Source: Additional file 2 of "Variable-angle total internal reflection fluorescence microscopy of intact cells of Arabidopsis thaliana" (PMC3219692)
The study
The authors vary the angle of the laser entering intact plant tissue, analyse the optics, and film GFP-tagged proteins near the plasma membrane under different illumination conditions.

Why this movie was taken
It is the variable-angle epifluorescence (VAEM, "pseudo-TIRFM") recording of clathrin light chain; companion files show another protein, PHOT1-GFP, and true TIRFM. In VAEM the laser angle is slightly below the critical angle, so light enters the cell. The cells should be hypocotyl epidermal cells of a 4-day-old Arabidopsis seedling (stated for the matching figure), wild-type (Col-0) background, expressing CLC-GFP, a protein of the coat of clathrin-coated vesicles. The seedling is pressed gently between cover glasses. Single greyscale channel: GFP, 471 nm excitation, 100x objective. 300 images, 100 ms exposure, 50 ms interval (probably 150 ms per frame, about 45 s in all, but the wording is ambiguous); playback 60 fps. 1 pixel = 0.16 µm, if the file was not rescaled. No clock or scale bar; the green line at the bottom edge is not explained.

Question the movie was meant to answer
How do CLC-GFP spots behave over time under VAEM illumination, and is their behaviour the same across the field?

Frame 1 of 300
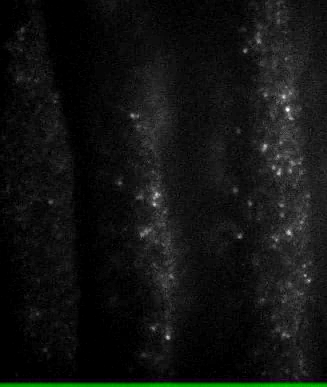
These are living epidermal cells of a seedling hypocotyl, long cylinders in which a large vacuole normally presses the cytoplasm into a thin layer beneath the plasma membrane. Clathrin light chain binds the heavy chains of the three-legged triskelia that assemble into vesicle coats, so CLC-GFP marks coats as well as unassembled clathrin in the cytosol. In other plant work, coats at the plasma membrane stay nearly fixed while they grow, then leave within tens of seconds as the vesicle pinches off, often still carrying its coat into the cytoplasm (PMC7012609). Clathrin also sits on the trans-Golgi network/early endosome, whose larger bodies move along actin (PMC7012609). Because VAEM light enters the cell, both pools can be seen, and the movie can separate them by movement and lifetime.

At the start, clathrin is already distributed unevenly. The leftmost strip of cell surface carries mostly faint, fine puncta, as expected for single membrane coats, whereas the middle and right strips add larger, brighter bodies, some clustered, which are probably trans-Golgi/endosomal. The haze around them fits cytosolic or out-of-focus CLC-GFP. The dark bands between strips probably mark surfaces curving out of the illuminated layer, rather than membrane lacking clathrin. One frame cannot show which spots move.

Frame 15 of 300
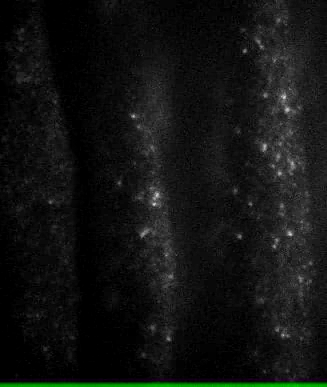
Over roughly two seconds, if each frame takes 150 ms, clathrin behaves in two ways within the same cells. Many bright bodies hold their places: the scattered spots beside the right strip, the tight pair midway down the middle strip and the spot in the left cell. This shows the tissue is not drifting, so the movement elsewhere is real. In the right strip, small bodies in the crowded group shift and regroup within a few frames, and the cluster lower on its outer edge changes arrangement. That is too fast for coats fixed in the membrane, and fits trans-Golgi/endosomal bodies jostled by cytoplasmic streaming, though spots moving in and out of the lit layer would look similar.

My earlier size-based sorting needs caution: some large bodies are stationary, so they could be paused or tethered endosomes, or clustered membrane coats. Two seconds is too short to judge coat lifetimes, and the left cell's faint puncta are too dim to follow reliably.

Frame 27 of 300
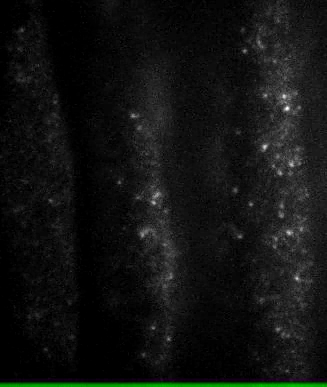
Clathrin-bearing bodies are reshaping locally rather than streaming in one direction. Midway down the middle strip, a short rod-shaped body keeps its bright end in place while its other end lengthens and curves into an arch over about two seconds (at 150 ms per frame). This could be a trans-Golgi/endosomal body drawing out a tubule, or a second small body passing a stationary one; the optics cannot separate these. A faint tail also appears beside one isolated fixed spot near the right strip, probably another body arriving there or coming into the lit layer.

In the right strip, a small pair low on the inner edge dims and loses its shape, while the brighter spot next to it persists. My description of the crowded group as regrouping was too broad: its lower members hold position, and mainly its upper members fade or rearrange. Mobile and anchored clathrin are therefore intermingled. The left cell shows no clear directed movement, and the fixed spots still outlast this short window, so their lifetimes remain open.

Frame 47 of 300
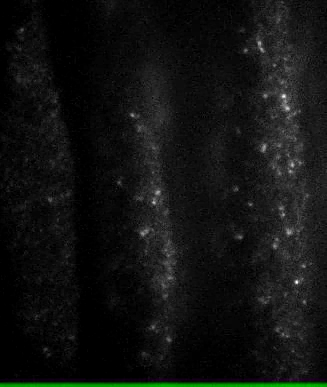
Clathrin-bearing bodies keep changing shape and making short moves around fixed anchor points, and none streams far along a cell. In the middle strip, the arch holds for about a second (at 150 ms per frame) and then shortens toward its bright end. That is compatible with a trans-Golgi/endosomal tubule retracting, or a second body leaving or dropping out of the lit layer. A body on the inner edge of the right strip also stretches into a short rod and rounds up again within about a second. Lower in that strip, a bright body shifts slightly along the cell in the first second, then stops and brightens. This looks like a small cytoskeleton-linked or streaming-driven step followed by tethering, though the mechanism is a guess.

The faint tail beside the isolated spot becomes a separate dim body and fades, so it was probably a passing neighbour. The isolated spots and the left cell's main spot have now persisted about seven seconds, still within known coat lifetimes.

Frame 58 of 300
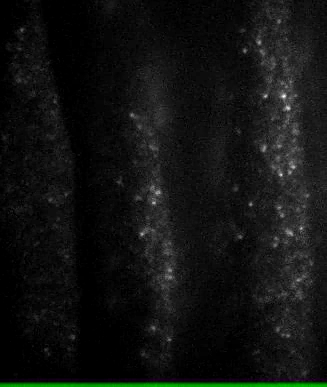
A clathrin-bearing body high on the right strip's inner edge divides, and one part starts to travel. After about a second (at 150 ms per frame) its short rod gives way to two spots; one keeps its place, while the dimmer one moves off along the cell by roughly half a micrometre in 0.6 s. This fits a trans-Golgi/endosomal body releasing a carrier onto a track, probably actin, although a passing body leaving a stationary one would look similar.

Low in the right strip, the compact bright body holds still at first and then loses about 40% of its signal within 0.3 s. It stays visible and then shifts slightly outward, so it has neither uncoated nor left. Partial sinking out of the lit layer or a change of shape is more likely.

In the middle strip, the body that had retracted its arch briefly forms a short arch again from the same fixed end. This repetition modestly favours one tethered, tubulating body over a chance passer-by.

The isolated spots remain in place after about 8.5 s, though the uppermost is dimmer. The left cell still shows no directed movement, and its main spot is faint.

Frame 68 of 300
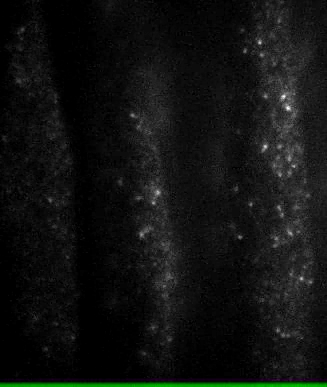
Two clathrin-bearing bodies low in the middle strip come together. The upper one closes a gap of roughly a micrometre within about a second (at 150 ms per frame), and a single hazier spot remains where the lower one sat. This could be fusion of trans-Golgi/endosomal bodies or one sliding over the other, since the optics cannot show membrane mixing.

High in the right strip, the small spot that separated from the inner-edge body continues away from it along the cell, about 0.4 µm in 1.7 s, while its former partner stays put. This persistence strengthens the idea of a moving carrier.

The middle strip's arched body stays extended from its fixed end for over a second, supporting a tethered, tubulating compartment. I called the faint signal beside an isolated spot a passing neighbour; its return to about the same place now favours a dim resident body or extension.

The isolated spots remain in place after about 10 s, the uppermost regaining a little of the signal it lost, and the left cell still shows no directed transport.

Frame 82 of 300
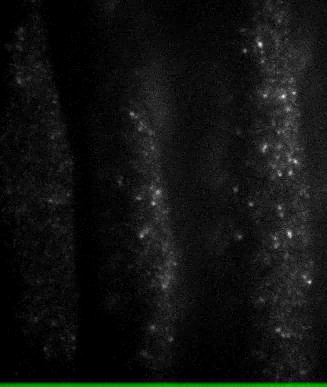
One small clathrin-bearing body travels steadily along the right strip while most others exchange signal and change shape in place. The spot shed by the inner-edge body advances about another micrometre in two seconds (roughly 0.5 µm/s at 150 ms per frame). Such a straight run is expected of a small trans-Golgi/endosomal body or released vesicle pulled along actin, and not of a coat fixed in the membrane.

In the right strip, the body below the isolated spots' level changes from a slanted rod to a bright, compact spot at the same place. This repeats the reversible elongation seen earlier, as expected of a tethered trans-Golgi/endosomal body, although two overlapping bodies could look alike. Lower down, one of two neighbours dims while the outer one brightens; fusion, a short move or a depth change are all possible, since no transfer is resolved.

Higher up, a small body appears beside a persistent bright one within about half a second, too fast for typical coat growth, so it probably moved into the lit layer.

The lowest isolated spot is dimming in place, while the left cell's main spot weakens without travelling.

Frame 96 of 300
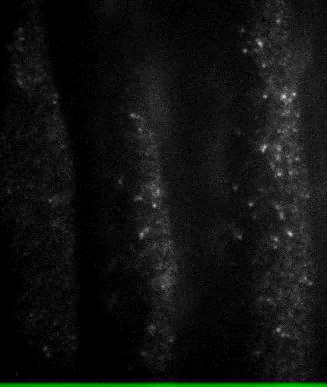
Clathrin signal rises and falls on a sub-second scale, while several bodies begin to move slowly. Low on the outer edge of the right strip, the outer of two neighbouring bodies flares to the brightest point in the field and then loses most of that signal within about half a second (at 150 ms per frame). Two dim bodies remain there afterwards, so the permanent fusion I allowed earlier is less likely. Neither coat growth nor bleaching would produce such a brief peak. A trans-Golgi/endosomal body bobbing through the lit layer, or briefly compacting, fits better.

The small travelling body high in the right strip goes on along the cell by about 0.7 µm. The uppermost isolated spot creeps about 0.25 µm along the cell, and the lower member of the middle strip's tight pair creeps about 0.4 µm the opposite way. Opposite directions rule out tissue drift, so these sites are loosely held rather than locked.

High in the right strip, a small body appears between two persistent spots, tightening them into a cluster, while the bright spot just below dims to haze.

The lowest isolated spot regains faint signal on one side while its core stays put. The left cell's main spot holds position.

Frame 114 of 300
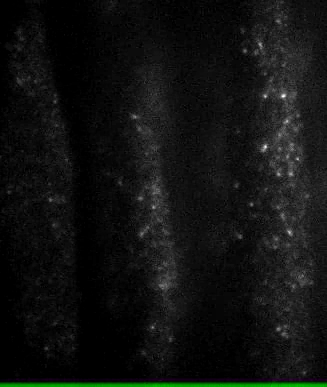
A clathrin-bearing body enters the crowded group of the right strip from above, and part of the apparent line-up there comes from its travel. After about a second (at 150 ms per frame) a faint spot between the upper cluster and the group brightens while moving along the cell, and it ends as the leading member of a short slanted file. It is probably the bright spot that dimmed below the cluster earlier, though it is too faint at first to be sure. A trans-Golgi/endosomal body pulled along actin would behave this way. Just above, the cluster loses its outer members within about half a second, leaving one compact spot in place.

The small body shed earlier from the inner-edge body also keeps going, about 1.3 µm in this interval, so two bodies in this strip move the same way along the cell.

The fixed body level with the lowest isolated spot draws out into a slanted streak toward a dimmer neighbour, and the middle strip's arched body re-extends, now straighter. Both fit tethered, tubulating trans-Golgi/endosomal compartments, though adjoining bodies could look the same.

The uppermost isolated spot continues its slow creep, still visible after about 17 s. The left cell still shows no rapid transport.

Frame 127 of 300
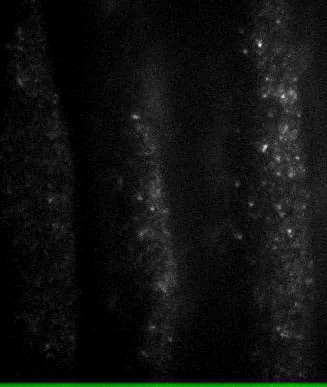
The leading clathrin-bearing body of the right strip's file travels on, and this breaks the file up. It advances about 1.1 µm along the cell in two seconds (at 150 ms per frame), stays compact at first, then dims into a hazy group as it nears the neighbours below. The file's lower members lose their alignment within about half a second, and a faint strand briefly joins the moving body to the cluster above. This fits a trans-Golgi/endosomal body pulled along actin, perhaps trailing a tubule. Higher in the strip, the small body shed by the inner-edge body also advances about a micrometre, at close to its earlier speed.

The inner-edge body that shed it, still in place, starts to brighten. Outer neighbours reappear beside the persistent compact spot above the crowded group within about 0.6 s and stay, so this site repeatedly gains and loses companions.

Lower down, the slanted streak shortens back to its fixed end, and the middle strip's extended body loses its rod shape, both again reversible.

The uppermost isolated spot has crept almost a micrometre over the last 7 s, whereas the other isolated spots hold position after about 19 s. The left cell shows no rapid transport.

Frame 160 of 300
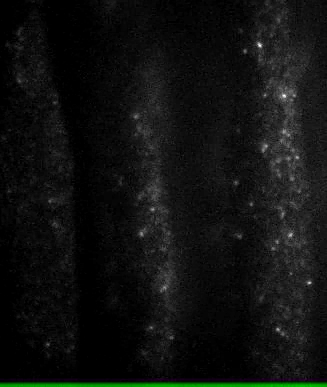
The two clathrin-bearing bodies that had travelled along the right strip now halt. The leading member of the former file becomes a compact, bright spot just above the crowded group and stays there. The small body shed by the inner-edge body slows and stops near the upper cluster, after about 5 µm in 12 s (roughly 0.4 µm/s at 150 ms per frame). A run followed by arrest fits trans-Golgi/endosomal bodies pulled along actin and then tethered.

High on the inner edge, the body that stayed behind becomes clearly brighter with only a slight shift, by clathrin loading, arriving material or a change in depth.

Two long-resident bodies on the inner side of the compact body level with the lowest isolated spot regain signal lost earlier, and the compact body stretches and rounds up again. The middle strip's tethered body also forms a slanted rod for over a second before compacting. The cluster above the crowded group loses most of its outer companions within about a second.

The uppermost isolated spot finishes its creep, about 1.3 µm from where it started, and the others remain after about 24 s. Clathrin coats in hypocotyl cells average about 33 s (PMC7012609), so membrane coats are not excluded. In the left cell, the lowest bright spot also creeps slowly along the cell.

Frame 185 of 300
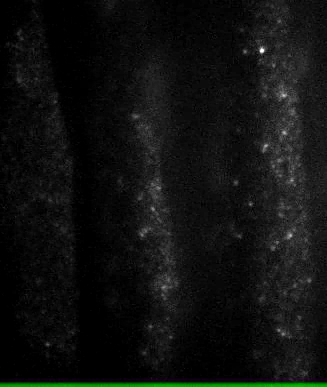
The bright clathrin-bearing body on the right strip's inner edge, which had earlier shed a travelling spot, now makes a directed move of its own. It holds still for about two seconds (at 150 ms per frame), then glides smoothly along the cell by about 0.8 µm, little more than its own width, over the next two seconds. The dim spot beside it stays fixed. It brightens further as it starts and stays bright. Coats fixed in the membrane would not glide, so this is probably a trans-Golgi/endosomal body pulled along actin or drifting in the cytoplasm. It goes the same way and at about the same speed (roughly 0.4 µm/s) as the travelling bodies seen earlier in this strip. The brightening fits movement into stronger light or merging with a dim neighbour.

On the right strip's outer edge, a bright spot loses most of its signal within about 0.6 s, at the site that flared some ten seconds before. Repeated flashes at one place favour a resident body bobbing through the lit layer over coat turnover. The middle strip's tethered body re-extends into a short rod.

The isolated spots persist after about 28 s, still within known coat lifetimes. The left cell's two midway spots fade without travelling, compatible with coat loss or a depth change.

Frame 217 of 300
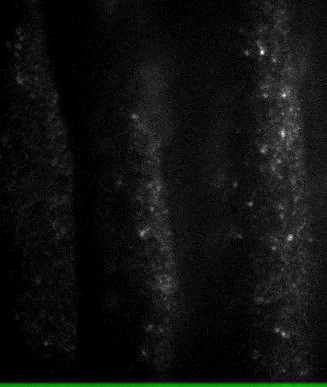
The gliding body has mostly stopped, so its directed move was a short step, not sustained transport. High on the right strip's inner edge, it creeps only slightly farther in the first second or so (at 150 ms per frame), then holds still and stays bright. By the end a faint extension trails back the way it came. This could be a trans-Golgi/endosomal body re-tethered and drawing out a tubule, or a dim neighbour.

The crowded group below changes faster than its anchors. Its small bodies form a partial ring that opens into a curve and disperses, while a persistent spot just above brightens and elongates along the cell over about two seconds. On the group's inner edge, a two-lobed rod dims, becomes two-lobed again, then ends as a weaker compact spot, so its remodelling is again reversible.

The middle strip's tethered body shortens, then re-extends from the same end. The isolated spots persist after about 32 s, the lowest faintly, and the left cell still shows no directed transport.

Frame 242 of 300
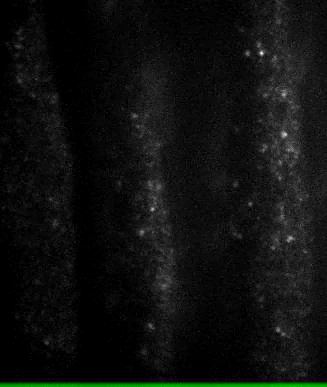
Clathrin-bearing bodies keep remodelling around anchors that outlast them. High on the right strip's inner edge, the body that had glided now holds still for almost four seconds (at 150 ms per frame), confirming that its move was a short step. Its trailing extension ends as a separate dim spot, so a neighbouring body or the product of a tubule's fission is now more likely than a lasting tubule.

The elongated spot above the crowded group rounds up within about a second and stays compact. On the group's inner edge, the weak spot becomes a rod and then two lobes again, as expected of a tethered trans-Golgi/endosomal body. Members of the group below gather briefly and disperse.

In the middle strip, the tethered body retracts its rod, while a spot above it brightens by roughly 40% in place over two to three seconds. That spot has been present since the start, as the lower member of the early tight pair, so this is a change in a long-lived body, by clathrin loading or depth, and not the birth of a coat.

The isolated spots persist after about 36 s, and the left cell shows no rapid transport.

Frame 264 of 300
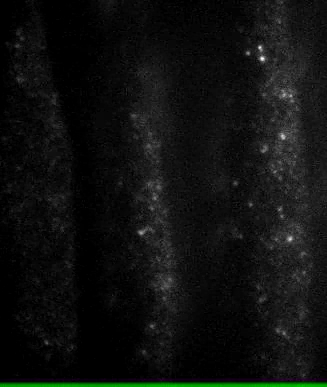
The clathrin-bearing body that had glided and stopped high on the right strip's inner edge now moves again in the same direction. It stays put for about two seconds (at 150 ms per frame), then advances along the cell by roughly its own width over the last second or so. The separate spot behind it brightens and shifts a little the same way, while the spot beside it stays fixed. I called the earlier move a single short step; stop-and-go travel is now a better description. A trans-Golgi/endosomal body pulled intermittently along actin would behave this way, with the follower perhaps linked to it or sharing its track or flow.

In the crowded group, a small bright spot appears on the outer side within about 0.6 s and is gone about a second later, too brief for a typical coat. The middle strip's tethered body re-extends near the end. The small spot above it weakens after a few seconds, so a depth change fits better than typical coat growth.

The isolated spots persist after almost 40 s, and the left cell shows no directed transport.

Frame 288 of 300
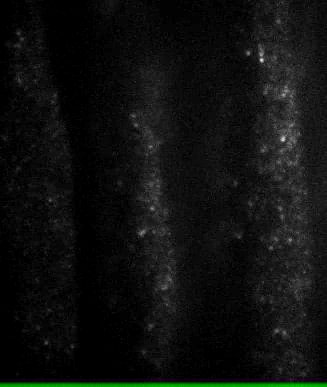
The stop-and-go clathrin-bearing body halts again and then slips back. High on the right strip's inner edge, it advances slightly farther within about 0.6 s (at 150 ms per frame), pauses, then retreats by almost half a micrometre over the next two seconds while losing nearly half its signal. The spot behind it becomes a streak reaching toward it, and the spot beside both stays fixed. This could be a tubule linking two trans-Golgi/endosomal bodies and pulling on the front one, or overlapping small bodies. The reversal fits a body only loosely engaged with its track.

Above the crowded group, the long-lived compact spot weakens into haze over about two seconds, then is bright and compact again at nearly the same place. A small spot nearby lasts only about half a second. Such reversals favour depth or shape changes over coat disassembly. Lower down, the bright fixed body loses about half of its signal within a second, without travelling.

The middle isolated spot, previously steady, dims by about a third over a second or so without travelling, too small and short a change to call uncoating. The others persist after about 43 s. In the left cell the lower bright spot remains, the midway spot brightens again at its old place, and no rapid transport is seen there.

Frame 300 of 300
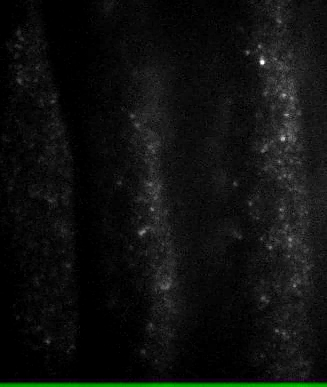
The stop-and-go clathrin-bearing body may have absorbed the streak behind it. Most of the streak disappears within about 0.3 s (at 150 ms per frame), and over roughly the next half second the body becomes compact and sharply brighter while moving slightly farther in its earlier direction. This fits a tubule retracting or two trans-Golgi/endosomal bodies merging. However, the body and its trailing signal dimmed together a few seconds earlier, so movement into stronger light is also possible. A small spot stays behind, so any merger was incomplete.

In the crowded group, a small spot appears within about a second and lasts to the end, while the long-lived spot below it holds still. The middle isolated spot is distinct again, so its brief dimming was not uncoating. The left cell's midway spot fades into haze, but its lower bright spot remains, about 1.2 µm from where it started.

Over about 45 s, behaviour differs across the field: long-lived sites and reversible remodelling dominate the brighter strips, and micrometre-scale runs at about half a micrometre per second were clear only for a few bodies in the right strip. The left cell shows slow creep but no rapid transport, and its faint puncta leave coat lifetimes unresolved.

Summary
In these hypocotyl epidermal cells, CLC-GFP reports clathrin in membrane coats, on trans-Golgi/early endosomal bodies and in the cytosol. In other plant work coats stay nearly fixed until the vesicle leaves, whereas large clathrin bodies are endosomal and move along actin (PMC7012609). Here (assuming 150 ms per frame) many sites lasted most or all of the 45 s, with companions appearing and disappearing around them within about a second. A body in the middle strip repeatedly extended and shortened from one fixed end, probably as a tethered, tubulating endosome. In the right strip, a rod on the inner edge split near 8 s; one part travelled about 5 µm in 12 s and stopped. A second body moved into the crowded group between about 15 and 19 s and then stayed. The part left behind grew brighter, glided from 26 s, paused, advanced again near 39 s, slipped back, and brightened at the end as a trailing streak vanished. Several "fixed" spots crept about a micrometre over 7–20 s, some in opposite directions, so the tissue was not drifting. Sub-second dimming with recovery showed that losing signal need not mean uncoating.

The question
The movie answers this partly. CLC-GFP behaviour is not the same across the field. Bright, long-lived or remodelling bodies dominate the middle and right strips (frames 1, 58, 114, 217, 300), and directed runs at about 0.4–0.6 µm/s are clear only in the right strip (frames 53–137, 104–130, 172–185 and 256–268). The left cell mostly shows faint, fine puncta without rapid transport, although its lower bright spot creeps 1.2 µm. Some of the contrast may come from how deeply light enters each cell; VAEM illumination is known to be uneven (PMC5401915). Coat lifetimes are unresolved because faint puncta cannot be followed, depth changes mimic loss, and the frame interval is uncertain. Without a second marker, coats and endosomes cannot be separated securely.

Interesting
1. One inner-edge body sheds a travelling spot, then itself moves stop-and-go and may absorb material behind it. This could be carrier release and intermittent pulling along actin. I am sure of the movements, but unsure of fission and fusion. Two-colour imaging with a trans-Golgi/early endosome marker and labelled actin would test it, as would latrunculin B, which halts Golgi and endosome movement in hypocotyl cells but not coat formation (PMC7012609).

2. The middle strip's body repeatedly extends from the same fixed end. It could be a tethered compartment forming tubules, perhaps for cargo sorting. The repetition makes me moderately confident, but a neighbouring body could look alike. Super-resolution or fast volume imaging with a membrane marker could separate these.

3. Several isolated sites outlast the roughly 33 s average of hypocotyl coats (PMC7012609), and some creep while a neighbour stays put or slowly dims. They could be loosely tethered endosomes, long-lived coats or reused coat sites. Persistence and creep are clear, identity is not. Dual imaging with a plasma-membrane adaptor such as TPLATE, plus true TIRFM lifetimes, would distinguish them.

